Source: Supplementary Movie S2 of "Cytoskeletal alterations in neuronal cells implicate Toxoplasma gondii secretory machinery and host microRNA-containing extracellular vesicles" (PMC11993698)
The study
The authors expose SH-SY5Y cells (a human neuroblastoma line) and primary mouse cortical neurons to tachyzoites of the parasite Toxoplasma gondii, and ask whether and how cell shape changes, including any role of material the cells release.

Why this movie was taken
It is part of the characterization of fractions enriched for extracellular vesicles (EVs). SH-SY5Y cultures were challenged with T. gondii (multiplicity of infection 2) for 24 h; the supernatant was cleared of debris at 2,000 g, spun twice at 100,000 g, and the fraction kept in PBS. It was diluted in PBS and placed in the chamber of a NanoSight Pro for nanoparticle tracking analysis, which counts particles and estimates size from their motion. Single panel, real-time video; the signal is light scattered by particles in suspension, not a fluorescent marker, and no cells are in view. The methods give 90 s per recording; whether this clip covers all of it is not stated. No clock or scale bar is printed.

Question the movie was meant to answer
Are particles detectable in this fraction, and how do they appear and move?

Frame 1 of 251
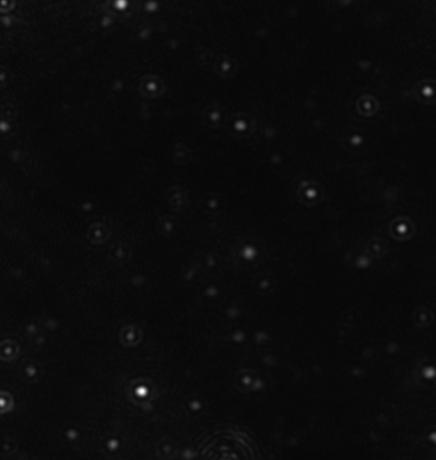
The suspension holds material shed into the medium by SH-SY5Y cells during 24 h with *Toxoplasma* tachyzoites, now freed of cells and diluted in PBS. Cells in general release such vesicles either by fusing multivesicular bodies with the plasma membrane (exosomes) or by budding directly from it (microvesicles), enclosing protein and RNA that can alter recipient cells. *Toxoplasma* also secretes vesicles, so this pool is probably a mixture of host and parasite products. Lipoproteins, protein aggregates and membrane fragments from lysed cells could co-pellet, and scattered light cannot tell any of these apart.

Once isolated, the vesicles have no motor: water molecules buffet them, and smaller ones diffuse faster, which is how tracking will estimate their hydrodynamic size.

At this moment the fraction clearly contains particles, several dozen of them, mostly separate and spread through the liquid. Their scattering ranges from barely detectable to intense, which suggests a heterogeneous population, since scattering rises steeply with size and also depends on composition. Depth contributes too: ringed particles probably lie off the focal plane, and the broad concentric pattern at the lower edge may be a large or strongly defocused one. A single frame cannot yet show motion or size.

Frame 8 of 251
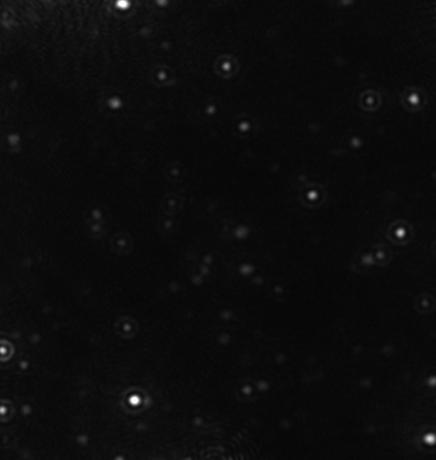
The particles are now visibly in Brownian motion, pushed by water molecules rather than moving themselves. Neighbours take short, irregular steps in unrelated directions: the intense particle at lower left shifts down, the ringed one above it shifts up, and the bright one near the upper right edge moves inward while its ringed neighbour barely moves. A flow would have carried them all the same way, so any drift here is small.

They also diffuse in depth. One particle at upper left goes from faint to bright, while the bright one near the centre dims, probably by crossing the focal plane or the illuminated layer. This weakens my earlier use of scattering intensity as a sign of size diversity, because one particle's brightness varies within a few frames.

The intense lower-left particle also moves further than some fainter ones, but so few steps are dominated by chance, and size needs longer tracks. I see no clear merging; close pairs may simply overlap in depth.

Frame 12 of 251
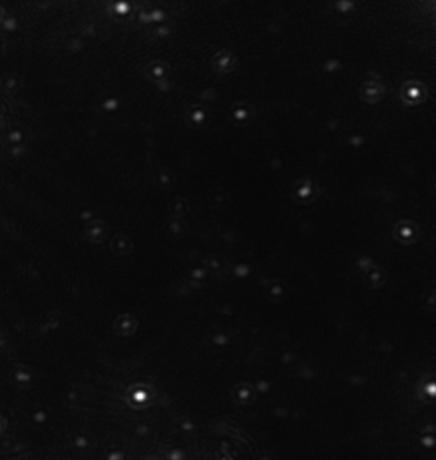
The same particles continue to diffuse, and their steps now differ more clearly. A moderately bright particle above the centre wanders down and left, brightening as it goes, while the intense lower-left one shifts only slightly. That weakens my earlier impression that this intense particle was unusually mobile. A larger, slower vesicle could explain the contrast, but four intervals are too few to tell.

Exchange with the surrounding liquid also changes which particles can be tracked: the two ringed particles at the left edge are no longer visible, probably having left sideways or in depth, and a hazy central one fades, while another appears in the upper right. The lower-right particle brightens and dims again, so brightness alone remains a poor guide to size.

Right of centre, a bright particle and a faint neighbour close together until their images overlap. This could be contact, but passage at different depths is equally possible. Only prolonged joint movement would support aggregation.

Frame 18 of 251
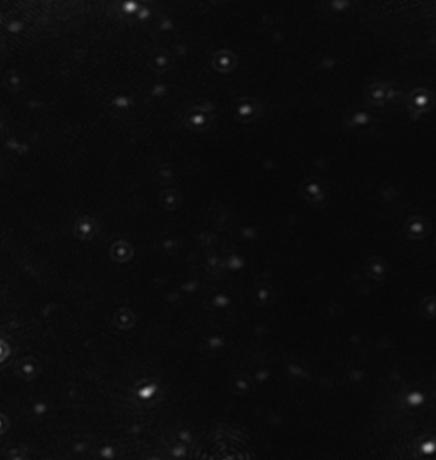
The particles keep diffusing independently, and their paths now show the reversals expected of thermal motion. The intense lower-left particle drifts down for about three frames, then moves back up past where it started. In the same interval a moderately bright particle below the upper-right pair climbs steadily and brightens, while the bright particle left of the upper midline hardly moves. Such differences could reflect size, but six intervals still leave chance a large part.

A ringed particle comes into view at the left edge, so the earlier loss there may have been a brief excursion out of the field. Right of centre, the faint companion first lies above the brighter particle, is then hidden, and now lies below it. They may have passed at different depths, though a tumbling doublet is not excluded.

Many particles briefly look stretched together, which suggests vibration or frame blending rather than vesicles changing shape.

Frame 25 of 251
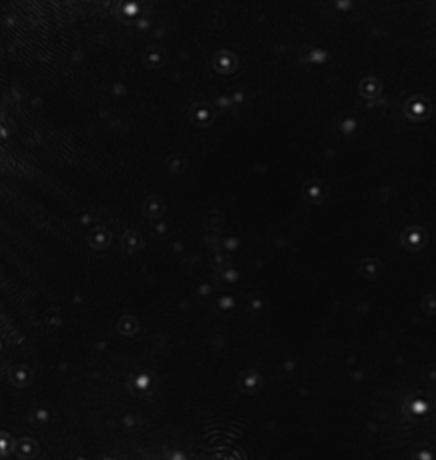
The vesicle suspension is still mixing by independent diffusion. In the left-centre, two ringed particles wander to the same level without joining, and the intense lower-left one keeps rising. Steps downward slightly outnumber those upward, so a weak drift is possible.

Persistence over more intervals makes mobility more informative. The ringed particle near the upper midline stays almost in place, which fits a larger, slower one, though chance still contributes. Its scattering dips and recovers meanwhile, so brightness need not track size. Elsewhere a faint upper-right particle brightens steadily, while a bright one above the centre fades as it moves up and left, probably from diffusion in depth.

Right of centre, the bright particle now appears without its faint companion. This favours a chance passage over a doublet, but the partner could be hidden. Below the centre, two faint particles converge into one brighter image, so contact and overlap in depth both remain possible.

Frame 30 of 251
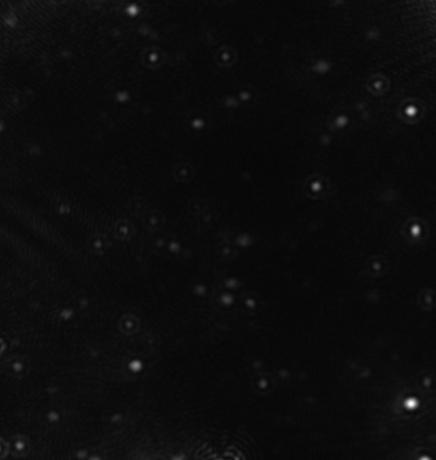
The vesicle suspension remains in thermal diffusion, and this interval weakens my earlier hint of a downward drift. The intense lower-left particle, a ringed one left of it and the bright one at mid-right all rise, whereas two bright particles in the upper half sink.

The two ringed particles in the left-centre draw closer and then separate again. That argues against stable attachment between them. The faint pair above the centre instead shifts sideways together with little change in spacing, while a brighter neighbour moves the opposite way. Their images stay clearly separate, whereas touching vesicles this small would probably blur into one, so I read the joint shift as chance. The convergence below the centre still shows one image, so it stays unresolved.

The ringed particle near the upper midline again stays close to its place while dimming markedly, so a larger, slower vesicle remains plausible. Exchange in depth continues: a faint particle at upper left brightens as a blurred one in the upper right fades.

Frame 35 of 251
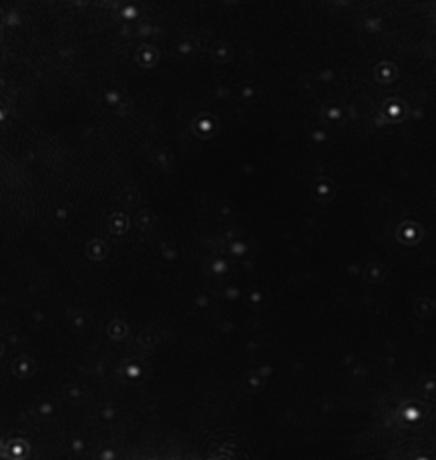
The vesicle suspension still disperses by thermal diffusion, and separation now tests the pairings I noted earlier. The faint pair above the centre moves clearly apart, supporting my reading that its joint sideways shift was chance. Below the centre, a particle climbs and brightens away from its neighbour, whereas lower down two faint ones draw closer but stay distinct. No pair shows the lasting joint movement expected of aggregation.

The intense particle near the right edge travels well to the left over these five frames, further than many dimmer ones, so strong scattering does not guarantee low mobility. The ringed particle near the upper midline again covers less ground than about three-quarters of the tracked particles, so a larger, slower vesicle there remains plausible. Leftward net moves are slightly more common, but several particles go the other way, so any drift is small.

Exchange in depth continues: a bright particle above the centre gains a ring as it brightens, and the concentric pattern at the lower edge fades, probably as its source shifts out of range.

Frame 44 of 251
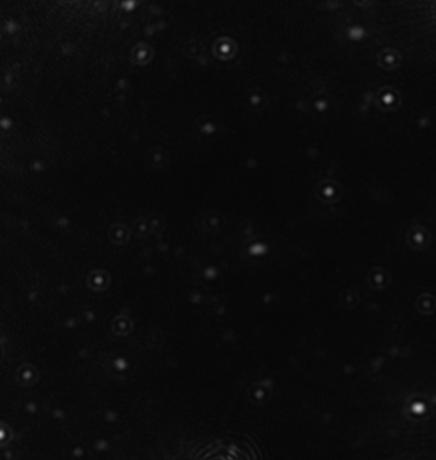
The vesicle suspension remains dispersed, and over these nine frames scattering changes much faster than position. The ringed particle near the upper midline jumps roughly three- to fourfold in brightness between single frames around 36 to 39, then ends bright with little sideways shift. The bright particle above the centre holds its place for most of the interval, then loses about two-thirds of its scattering in the last step. Diffusion in depth probably contributes, but jumps this abrupt could also come from tumbling of a non-spherical particle or interference with light from neighbours, and one dim frame does not show that a particle has left the layer.

The ringed particle's low mobility keeps a larger vesicle plausible there: so far its mean-square steps are roughly half the typical value. The concentric pattern at the lower edge returns, so its source had not left for good.

The left-centre ringed pair separates further as the lower particle sinks and brightens, strengthening the case against attachment. The two faint particles that had drawn closer lower down descend together, but their spacing repeatedly widens and narrows, which argues against a rigid aggregate. One particle right of centre becomes elongated while others stay round; overlap, motion during exposure or a doublet could explain it. Net moves remain mixed in direction, with no clear shared flow.

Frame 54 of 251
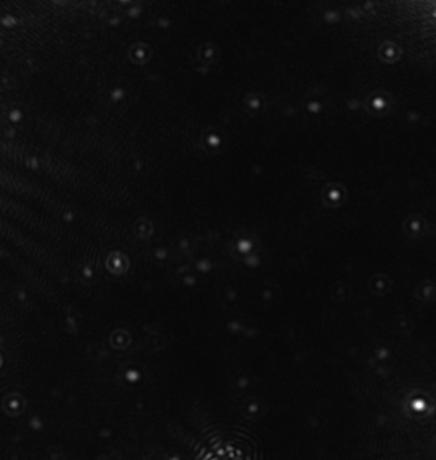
The vesicle suspension stays dispersed, and the elongated image right of centre now resolves into two particles. It splits into two lobes, briefly blurs again with a different orientation, then opens a clear gap between a bright particle and a fainter one. The changing spacing argues against a rigid doublet, so overlap in depth is the likelier reading of my earlier query.

The left-centre ringed pair approaches again as the upper particle sinks and brightens while the lower one drifts up and left, losing its ring, yet they remain apart. The ringed particle near the upper midline dims early and then works steadily leftward, further than most particles in this interval. That makes it a less secure slow candidate, although its mean-square steps since the start are still only about half the typical value. The most intense particle, at lower right, barely moves and is now a candidate too.

The source at the lower edge scatters as several bright spots, which suggests a cluster or large irregular particle rather than one small vesicle, though defocus interference could contribute. Several lower-left particles sink while others elsewhere rise, so no common flow is evident.

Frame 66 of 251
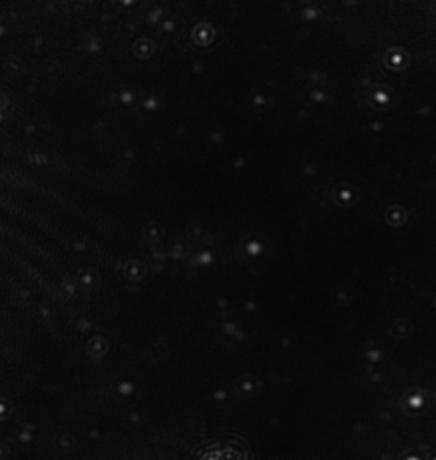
The vesicle suspension is still dispersing, and diffusion in depth again explains much of what changes. The bright particle above the centre fades almost completely while hardly shifting sideways. The bright central particle also loses the faint companion just below it by about the sixth frame of this interval, and the companion does not visibly return, as expected if two independent vesicles had briefly overlapped.

The ringed particle near the upper midline brightens and dims repeatedly as it moves upward. Crossings of the illuminated layer could do this, as could tumbling of a non-spherical particle, so brightness remains a poor guide to size.

The intense lower-right particle stays nearly in place over another 12 frames, strengthening the case for a larger, slower one. The multi-spot source at the lower edge also keeps its position, which fits a large body or one stuck to the chamber.

Several upper and central particles move right while many lower ones move left. Weak circulation is possible, but exceptions in both regions leave chance equally plausible.

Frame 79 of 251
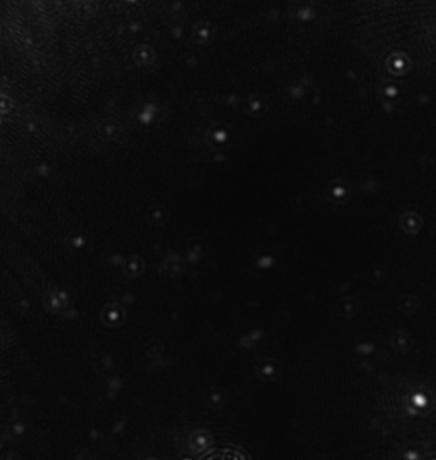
The fraction remains in thermal diffusion, but one pair now moves more like a unit. Below the centre, two faint particles travel right together across the whole interval, keeping roughly the same spacing while the line joining them turns. A tumbling aggregate, or vesicles bridged by debris, could do this. Against that, touching vesicles should be too close to resolve, so chance is still possible.

In the upper left, two separate particles converge into one image, then show two lobes; contact and overlap in depth both fit. At the lower edge, a ringed particle becomes distinct beside the multi-spot source. It may be passing nearby or coming off it.

Mobility differs clearly. A lower-left particle moves steadily down and right, brightening late, as a ringed neighbour below fades. The left-centre ringed particle and the intense lower-right one end near where they began, favouring larger size for the latter. Several lower particles now move right, which weakens my suggestion of circulation.

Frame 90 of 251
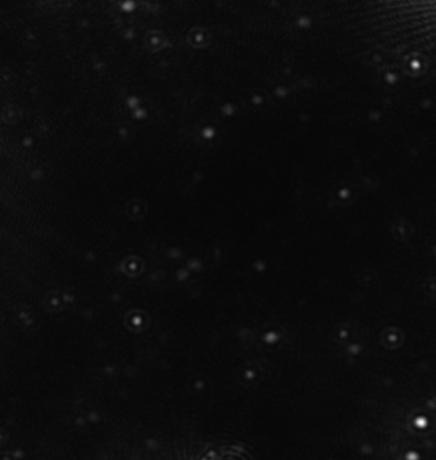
The suspension keeps mixing by diffusion, and the pair I had thought might move as a unit now comes apart. Below the centre, the two faint particles roughly double their spacing while the right-hand one flares and dims from frame to frame and ends bright, so a rigid aggregate is unlikely. The upper-left pair likewise opens from one blurred image into two distinct particles, which argues against fusion. They stay neighbours, though, so a loose link is not excluded.

The intense lower-right particle sinks steadily, so it is free in the liquid rather than stuck. Sedimentation of a dense body is possible, but image-down may not be gravity's direction, and chance could produce the same path. Its mean-square steps are still only about 0.6 of the typical value, so low mobility remains likely. The left-centre ringed particle holds its place while dimming and rebrightening, and it too moves about half as far in mean-square terms, a second candidate for a larger, slower vesicle.

The ringed particle beside the lower-edge source moves into its pattern rather than away, favouring passage nearby over shedding. Meanwhile the upper-right ringed particle moves right as its neighbour rises, so no shared flow is evident.

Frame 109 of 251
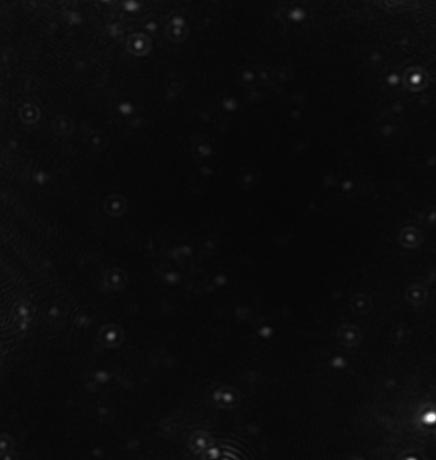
The vesicles keep diffusing, and the longer paths now separate slow particles from ones that merely looked still. The intense lower-right particle stops sinking, rises to the right edge, is partly cut off, then comes back in. Such a reversal fits thermal motion better than sedimentation, but its mean-square steps stay near 0.6 of typical, so a larger vesicle remains likely. The left-centre ringed particle drifts left while dimming and rebrightening, moving about as much as others here. The clearest case is the moderately bright particle right of centre whose faint companion I followed early on: since frame 1 it has moved only about half as far in mean-square terms. At the upper edge, a strong scatterer in view throughout moves sideways by about a fifth; it may be large or close to a surface.

Encounters remain mostly transient. Two ringed particles near the top close up, then separate; one of them now sits beside another particle. At lower centre, two particles converge by about frame 99 and stay together for roughly ten frames, nearly blurring into one and then showing two lobes. That is the best candidate for contact so far, but the resolved gap still allows overlap in depth. A ringed particle stands clear of the lower-edge source again, consistent with passage nearby, though its identity is uncertain.

Many left-side particles shift left while those at right move in mixed directions, so a weak local flow is possible.

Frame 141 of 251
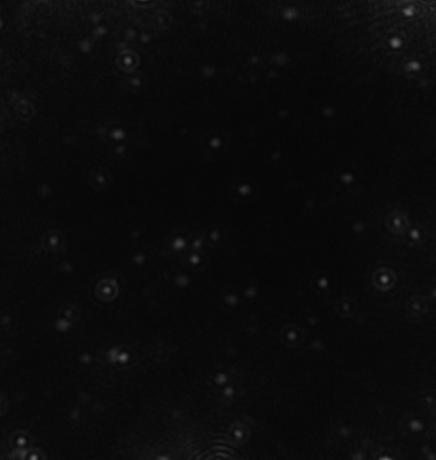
The vesicles continue to exchange with the liquid outside the view. The intense lower-right particle leaves through the right edge by about frame 114 and has not returned; it moved less than its neighbours up to then, but its size stays unconfirmed.

Several close encounters now look transient. At lower right, a particle drifting steadily left closes on a dimmer one until they nearly touch around frame 120, then passes it and the gap widens. The upper-right pair meets at about the same time and then separates. The lower-centre pair, my best candidate for contact, stays close throughout: its spacing opens and narrows repeatedly while the joining line swings round, so a rigid doublet is unlikely, though a loose link or a long chance encounter both fit. At lower left, two particles converge into a double-lobed image, a new case that cannot yet be told from overlap.

Depth changes continue: a group left of centre brightens, probably entering focus, while the lower-edge source loses its bright spots but keeps its rings. A ringed particle seems to cross that source, favouring passage over shedding. Individual directions remain mixed, but right-hand particles shift left on average by rather more than half their own wandering, so a weak local drift is likely there.

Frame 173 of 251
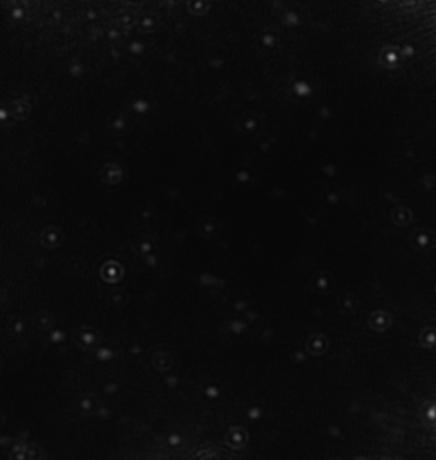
The suspended vesicles keep meeting and parting by diffusion, which settles two open cases. At lower left, the double-lobed pair collapses into one bright image by frame 146, reopens with the fainter particle on the other side, and is clearly separate at the end, so the vesicles passed each other rather than fusing. The lower-centre pair, neighbours for some 60 frames, roughly triples its spacing, which rules out lasting adhesion there.

At upper left, the ringed particle joins neighbours in an enlarged, irregular image around frames 162 to 168, then separate particles reappear; brief overlap explains this better than aggregation. At upper right, a bright particle and a fainter neighbour stay close from about frame 146 while the line between them turns. A loose link is possible, but they remain resolved and similar pairs have dispersed.

The ringed particle just above the lower-edge source ends near its start even as that source dims, but its steps in between are about as large as typical, so the return is probably chance rather than a sign of size. Meanwhile the group left of centre thins and fades, through spreading and probably loss of focus.

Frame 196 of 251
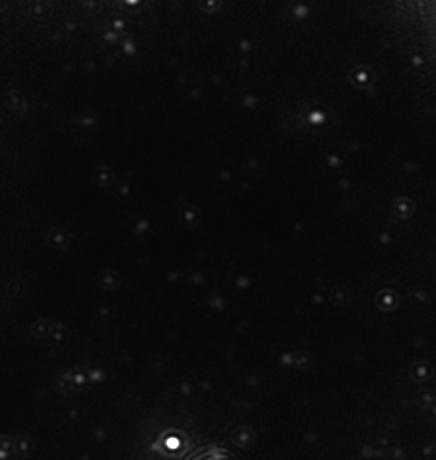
A far stronger scatterer now diffuses into view beside the rest of the vesicle pool. Its rings appear at the lower edge by about frame 178, its saturated core follows by frame 182, and it then rises slowly with little sideways movement. It is separate from the lower-edge source, which persists beside it. A large vesicle, a cluster or residual cell or parasite debris is plausible; light scatter cannot say which. Two bright upper-right particles sink meanwhile, so a common flow does not explain its rise.

The upper-right pair, which I thought might be loosely linked, separates from about frame 177 until the gap is several times wider, so it was probably a passing encounter.

The left ringed particle dims, brightens and dims again almost in place, as does the ringed one near the lower-edge source, though less dramatically. Their steps differ, however: the left one moves about half as far as typical in mean-square terms, as it has since about frame 122, and is a reasonable candidate for a larger, slower vesicle. The one near the source moves like the rest, so its stillness is probably chance.

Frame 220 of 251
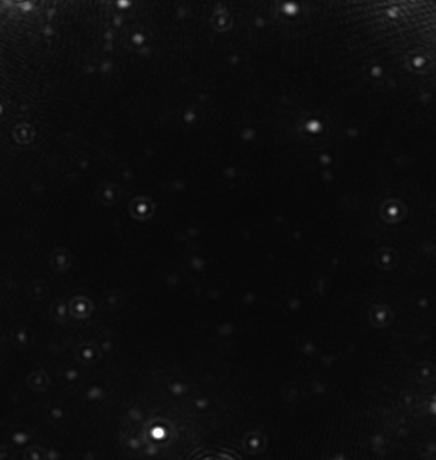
The vesicle pool keeps mixing by diffusion, and the very strong scatterer shows the same random reversals. Its rise stalls and reverses by about frame 208, after a slight drift right, then it moves up and left. This corrects my picture of a steady rise and fits thermal motion. Its mean-square steps are only about 0.6 of typical, which, with its constant saturation, supports a larger body: a large vesicle, cluster or debris. Several faint particles appear beside it late; passage into the illuminated layer explains them more simply than shedding.

At lower left, two closely spaced particles stay together until about frame 208 and then open a wide gap, again arguing against aggregation. Right of the midline, a faint pair remains neighbours, but its spacing varies too much for a rigid doublet.

The left ringed particle, if the same one, moves well down, weakening its case as large and slow. The one near the lower-edge source brightens, and its steps remain as large as typical. Elsewhere, a left-centre particle brightens and gains a ring almost in place, while an upper-right one dims, consistent with diffusion in depth.

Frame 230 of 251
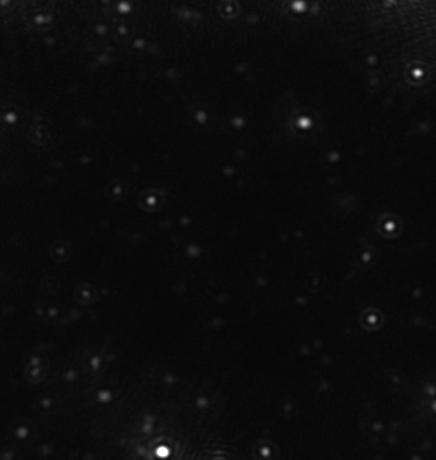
The vesicle pool is still in thermal diffusion, and the very strong scatterer now turns back down. It drops quickly at first, then creeps to the lower edge while staying saturated, so its path has reversed again, as expected without propulsion. The ringed particle near the lower-edge source also moves down and right, about as far as many neighbours, in keeping with its ordinary mobility. Weak local flow could carry both, but ringed particles at left and left-centre rise.

The far-left ringed particle shifts right while flickering, bright in one frame and faint in the next, as a brighter one enters from the left edge. The upper-right ringed particle brightens early and stays bright, probably after diffusing in depth.

At lower left, a ringed particle and a fainter one converge into a two-lobed image by the end. Overlap is likelier than adhesion, given how earlier pairs parted. The bright right-hand particle briefly elongates around frame 228 and is round again by frame 230, so motion or frame blending explains this better than a doublet.

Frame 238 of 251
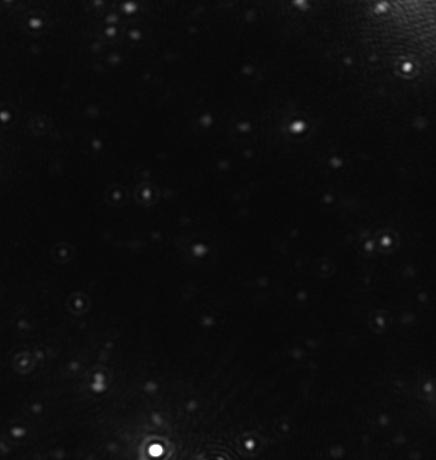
The vesicle pool keeps mixing by diffusion, and another strong scatterer may be approaching from outside the view. A fringed haze at the upper-right corner roughly doubles through the interval, much as rings preceded the very strong scatterer earlier. Weaker haze in that corner has come and gone before, and no core is visible, so its nature, and whether it will enter, remain open. The existing strong scatterer stays saturated and creeps left along the lower edge.

The lower-left ringed particle and its faint neighbour open to nearly twice their spacing by about frame 236, which argues against a rigid doublet, but they stay neighbours, so they have not clearly parted. Just to their right, two other particles converge steadily into a two-lobed image as the line between them turns; earlier pairs parted after similar encounters, so contact is unproven. At right, a bright particle and a fainter one approach but stay resolved.

The lower of the bright right-hand particles dims late while a central one brightens, probably through diffusion in depth. Many lower particles shift left, so weak local flow is possible, but several central ones move right.

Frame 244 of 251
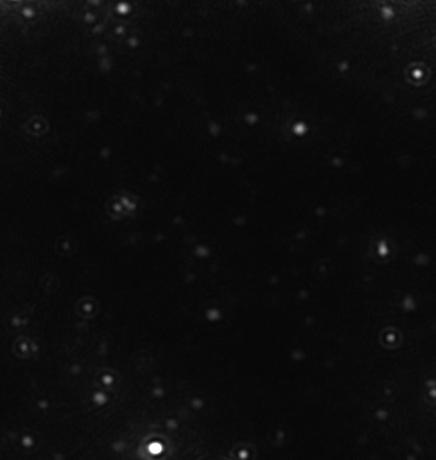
The vesicle pool keeps forming and undoing brief encounters by thermal diffusion. The two-lobed pair at lower left wavers until about frame 240, then opens into two distinct particles whose joining line has tilted, so that encounter too was probably overlap. Near the left edge, the ringed particle and its faint neighbour overlap again around frame 242 and reopen with the neighbour on the other side, which fits passage better than attachment.

Two new encounters form. In the left-centre, two ringed particles close steadily from about frame 241 and end in a three-lobed image; the extra lobe could be a third vesicle or frame blending. At right, a fainter particle swings from beside a bright one to above it and merges into one elongated image. Contact is possible, but earlier pairs mostly parted.

The upper-right haze flickers and largely fades by frame 244 without a core appearing, weakening my suggestion that a strong scatterer was approaching. The existing one stays saturated and barely moves.

A bright particle in the upper right dims until about frame 241 and recovers, while a ringed lower-right one brightens as it sinks, consistent with diffusion in depth.

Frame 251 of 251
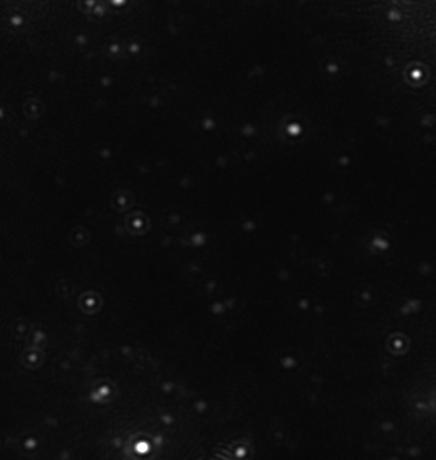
The vesicle pool ends the recording still dispersing by thermal diffusion. The left-centre encounter proves transient: the lobes collapse to nearly one image by frame 246, reopen, and leave two ringed particles clearly apart by frame 249. This argues against fusion and suggests the extra lobe was frame blending or a third vesicle lost from view.

The right-hand pair stays together throughout, alternately resolving and blurring as its joining line swings from upright to nearly horizontal. A tumbling doublet remains possible, but seven intervals cannot exclude overlap. At lower left, the pair that had parted converges again, as random walks between neighbours allow.

The strong scatterer drifts left along the lower edge, still saturated. The upper-right haze flickers weakly without a core, so its source remains unknown.

Overall, the fraction contains abundant, mostly separate particles without proven aggregation. Across the recording their mean-square displacement grows in proportion to elapsed frames, about sixteenfold over sixteen frames, as free diffusion predicts and propulsion would not. Scattering alone cannot establish that they are vesicles, or whether host or parasite released them.

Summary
*Toxoplasma*-challenged SH-SY5Y cultures shed material over 24 h. The fraction recovered from their medium is a dilute suspension with no motor of its own: water molecules push each particle, smaller ones diffuse faster, and this lets tracking estimate size. With no clock, I give times as frames. About 90 spots are detectable per frame, roughly 30 of them bright. Their mean-square displacement grows in proportion to elapsed frames, and neighbours' steps are almost unrelated; shared drift is only about a thirtieth of a typical step. Diffusion in depth probably made many particles brighten, fade or vanish, while others crossed the edges; an intense one left by about frame 114. Encounters mostly ended in parting: the left-centre ringed pair (frames 25–35), pairs at lower left (by 173) and upper right (by 196). A lower-centre pair stayed close from about frame 99 to 156, then separated. A saturated scatterer appeared at frames 178–182, rose, then reversed repeatedly until the end. Another source kept its place at the lower edge for most of the recording. Mobility is heterogeneous: a few long-tracked particles move only about half as far as typical in mean-square terms.

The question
Yes, particles are detectable; this movie answers the question clearly for presence, appearance and type of motion. Frames 1, 30, 79, 196 and 251 each show abundant, mostly separate particles with widely varying scattering, some ringed. Wandering, reversals and linear growth of mean-square displacement fit Brownian motion without propulsion. The spread in mobility exceeds what chance alone would give identical particles, so sizes probably differ. No aggregation is proven. Without scale or frame rate, the movie gives no absolute size or concentration. It also cannot show that the particles are vesicles, since scatter mode does not separate them from protein aggregates or other contaminants [PMC11477862], whether host or parasite released them, though *Toxoplasma* is known to secrete vesicles [PMC11958994], or whether infection changed their release, because no uninfected sample or buffer blank is shown.

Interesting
1. A few particles are persistently slow: one right of centre (frames 1–173), the intense lower-right one (32–116) and the saturated scatterer (182–251) have about half the typical mean-square displacement, which would mean roughly twice the hydrodynamic diameter. A scatterer at the upper edge (1–142) moves even less and may be large or near a surface. Yet an intense lower-left particle (1–48) moves as much as typical, so brightness alone does not predict size. The scatterer could be a large vesicle, a cluster, or cell or parasite debris that survived clearing. Electron microscopy, filtration and staining for vesicle and *Toxoplasma* surface proteins would help.

2. Brightness flickers faster than position changes. Some ringed particles jump several-fold within one frame almost in place (upper midline, frames 36–44), on top of slower changes that fit diffusion in depth. Tumbling of non-spherical particles or interference with neighbours' light is possible, with low confidence. Cryo-electron microscopy, polarised scattering, and spherical beads as a control would separate these.

3. Close encounters rarely last, suggesting that the particles do not readily stick in PBS. I am moderately sure, since overlap in depth mimics contact, and a possible tumbling doublet remains at right (frames 244–251). Three-dimensional tracking, zeta potential, and size measured over hours would test it. Whether vesicles stay dispersed could affect the dose reaching neurons.

